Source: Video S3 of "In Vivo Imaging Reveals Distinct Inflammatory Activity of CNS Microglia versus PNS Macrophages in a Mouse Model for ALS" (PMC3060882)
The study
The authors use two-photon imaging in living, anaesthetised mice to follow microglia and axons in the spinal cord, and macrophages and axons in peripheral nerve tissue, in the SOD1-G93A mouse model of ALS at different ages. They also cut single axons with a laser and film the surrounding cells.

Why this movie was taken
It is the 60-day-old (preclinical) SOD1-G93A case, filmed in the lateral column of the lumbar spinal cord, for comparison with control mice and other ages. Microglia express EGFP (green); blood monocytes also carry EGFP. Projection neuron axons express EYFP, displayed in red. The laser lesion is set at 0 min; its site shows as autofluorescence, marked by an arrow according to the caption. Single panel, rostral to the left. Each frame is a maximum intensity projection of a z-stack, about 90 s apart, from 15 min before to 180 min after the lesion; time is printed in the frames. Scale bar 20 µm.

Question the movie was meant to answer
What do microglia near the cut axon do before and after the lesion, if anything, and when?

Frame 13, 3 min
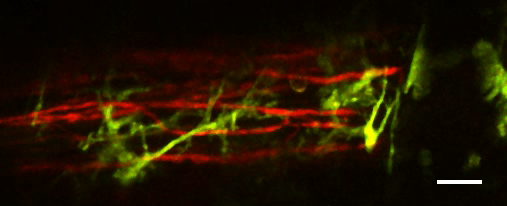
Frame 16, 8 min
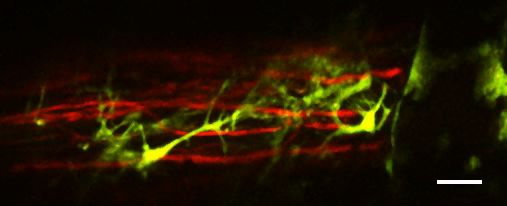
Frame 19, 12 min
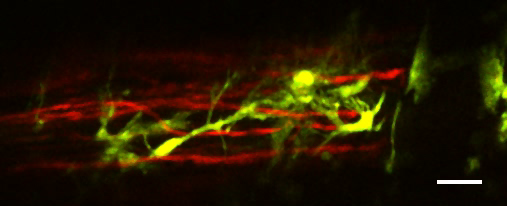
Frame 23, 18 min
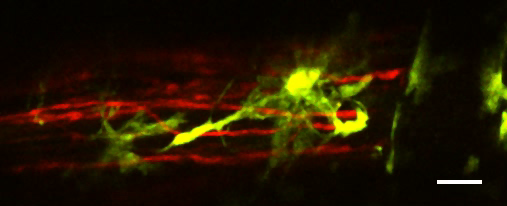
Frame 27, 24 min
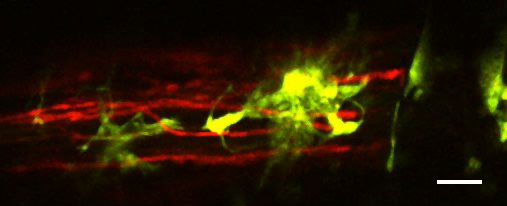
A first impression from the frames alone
One white-matter microglial cell moves its bright body about 45 µm to the lesion within half an hour. Frames: the bright body condenses at the rear of the trunk from 4-6 min, slides along the pre-existing process, moves fastest at 18-24 min (about 3 µm/min), and stalls at the meshwork by about 32 min while its tail is absorbed. Established: acute responses to small CNS lesions are usually carried by processes, with somata moving little in the first hour. Inference: the leading process may first anchor at the lesion and the cell then pull its body along it. This could be a feature of the preclinical mutant, of white-matter microglia, or of this one cell.

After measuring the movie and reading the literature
Microglial body slides to a cut axon
After a laser cut in the spinal cord of one young ALS-model mouse, the bright body of one microglial cell slides about 30-45 micrometres along its own trunk to the wound within about half an hour, a rapid body movement that the source paper itself reports for this movie.

When an axon is cut in the spinal cord, nearby microglia usually send processes to the wound. One rostral cell here goes further and moves its body. No nuclear label or depth information exists in this movie, and matched control lesions are few, so mechanism and cause stay untested.

What is seen is clear. The kymograph shows one compact, bright mass sliding along the trunk towards the lesion and leaving darkness behind. Its rear edge advances 41-44 µm between 4.5 and about 33 min at each of three thresholds: about 1.5 µm/min at first, 2.6-2.8 from 18 to 25 min, then a stall. The trunk is still before the cut, and axon drift is under 1 µm.

Some results go against the first reading. No compact body is visible at the starting point before the lesion; it brightens in frames 12-14, just at a step in the movie. From the trunk's pre-lesion rear end the advance is only about 32 µm. The tail is not wholly absorbed. A caudal neighbour also moves about 15 µm.

The best explanation is real migration, the body following a process that, by eye, reaches the lesion first. Pulling is one possible mechanism; nothing here tests it.

Does it repeat? Bodies moving more than 25 µm number 2 of 6 in two preclinical lateral movies (this one and S4), 0 of 7 in two control lateral movies, 0 of 5 in preclinical dorsal S8 and 0 of 3 in control dorsal S7. These counts do not separate the groups statistically. Two of three bodies in control S1 move 14-17 µm, mostly after 25-30 min. So the mutation is not needed for a soma to move; earlier and longer travel in the preclinical lateral column remains a suggestion.

The source paper already states it. It names 'a rapid movement of cell somata towards the lesion site (in some cases even within a few minutes)' as part of the preclinical response and cites this movie; the S3 caption repeats it. Its response measure does not separate soma migration from process ingrowth. Figs 1-3 plot no soma track or speed, and Fig 3 finds no difference in the dorsal column, in line with the still somata in S7 and S8. Cortical studies report the same sequence, process then body, over hours.

The finding is real and already stated by the authors. What is added is a speed profile for one cell.

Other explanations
1. Cytoplasm or EGFP flows forward while the nucleus stays behind. For: no nuclear marker. Against: the rear of the path falls to 16-27 grey levels by frame 26. About 8%. A dim neighbouring cell stays rostral and could hide a nucleus.
2. A change of focus at the lesion brought the soma into view, so part of the 45 µm is not travel. For: the step at frame 12 and the sudden bright rear at frames 12-14. Against: it cannot make the smooth slide in frames 16-34, where axons stay registered. About 40% that it affects the starting point; under 5% that it explains the slide.
3. Drift or display artefact. Axon shift under 1 µm, pre-lesion trunk still. About 1%.
4. Blood monocyte crawling along the trunk. The body is continuous with the trunk and does not come from the vessel on the right. About 4%.

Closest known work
Nearest: PMC3060882 (opened, the source): same cell, same claim of rapid soma movement; left over is only the track and speed profile of one cell.
PMC3428282 (opened, same group): microglial response to a laser axon cut in control and SOD1 mice, inhibited by local methylene blue; does not separate process ingrowth from soma immigration.
PMC13476746 (opened): cortical laser lesion, leading process forms and others retract, process extension precedes the body; mean 3.1 µm/h in Cx3cr1-gfp/+. Same mode, far slower on average, sampled every 4 h.
PMC6019563 (opened): cortical microbleeds, microglia migrate up to 40 µm over hours to days. Same distance, slower.
PMC12782555 (opened): prion-infected slices, cell body translocates along its processes; highly mobile cells 13-19 µm/h. Same mode in disease, no acute lesion.
PMC9674339 (opened): zebrafish microglia, branch-mediated against migratory engulfment; related only loosely.

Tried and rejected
Blob trackers jumped to a neighbour or merged with the meshwork in several frames; replaced by the kymograph and rear-edge fit. First S2 seeds were offset and hopped; repeated in a check. The S4 tracker seeded at (104,152) ran into the meshwork and is not counted. S1 steps of about 11 px near frames 39-42 coincide with a shape change; red shift there is under 2 px, so not drift, but part may be redistribution of brightness within the body. In S7 the cell beside the axon was ambiguous (10.2 µm net, dim, with jumps, merging with the ring) and is not counted; the lower S7 body was only distinct from frame 21, and backward tracking to frame 6 gave 4.5 µm on a dim signal. Laplacian variance at frame 12 was discarded because of the printed arrow. S5, S6, S9 and S10 could not be opened (five-movie limit reached).

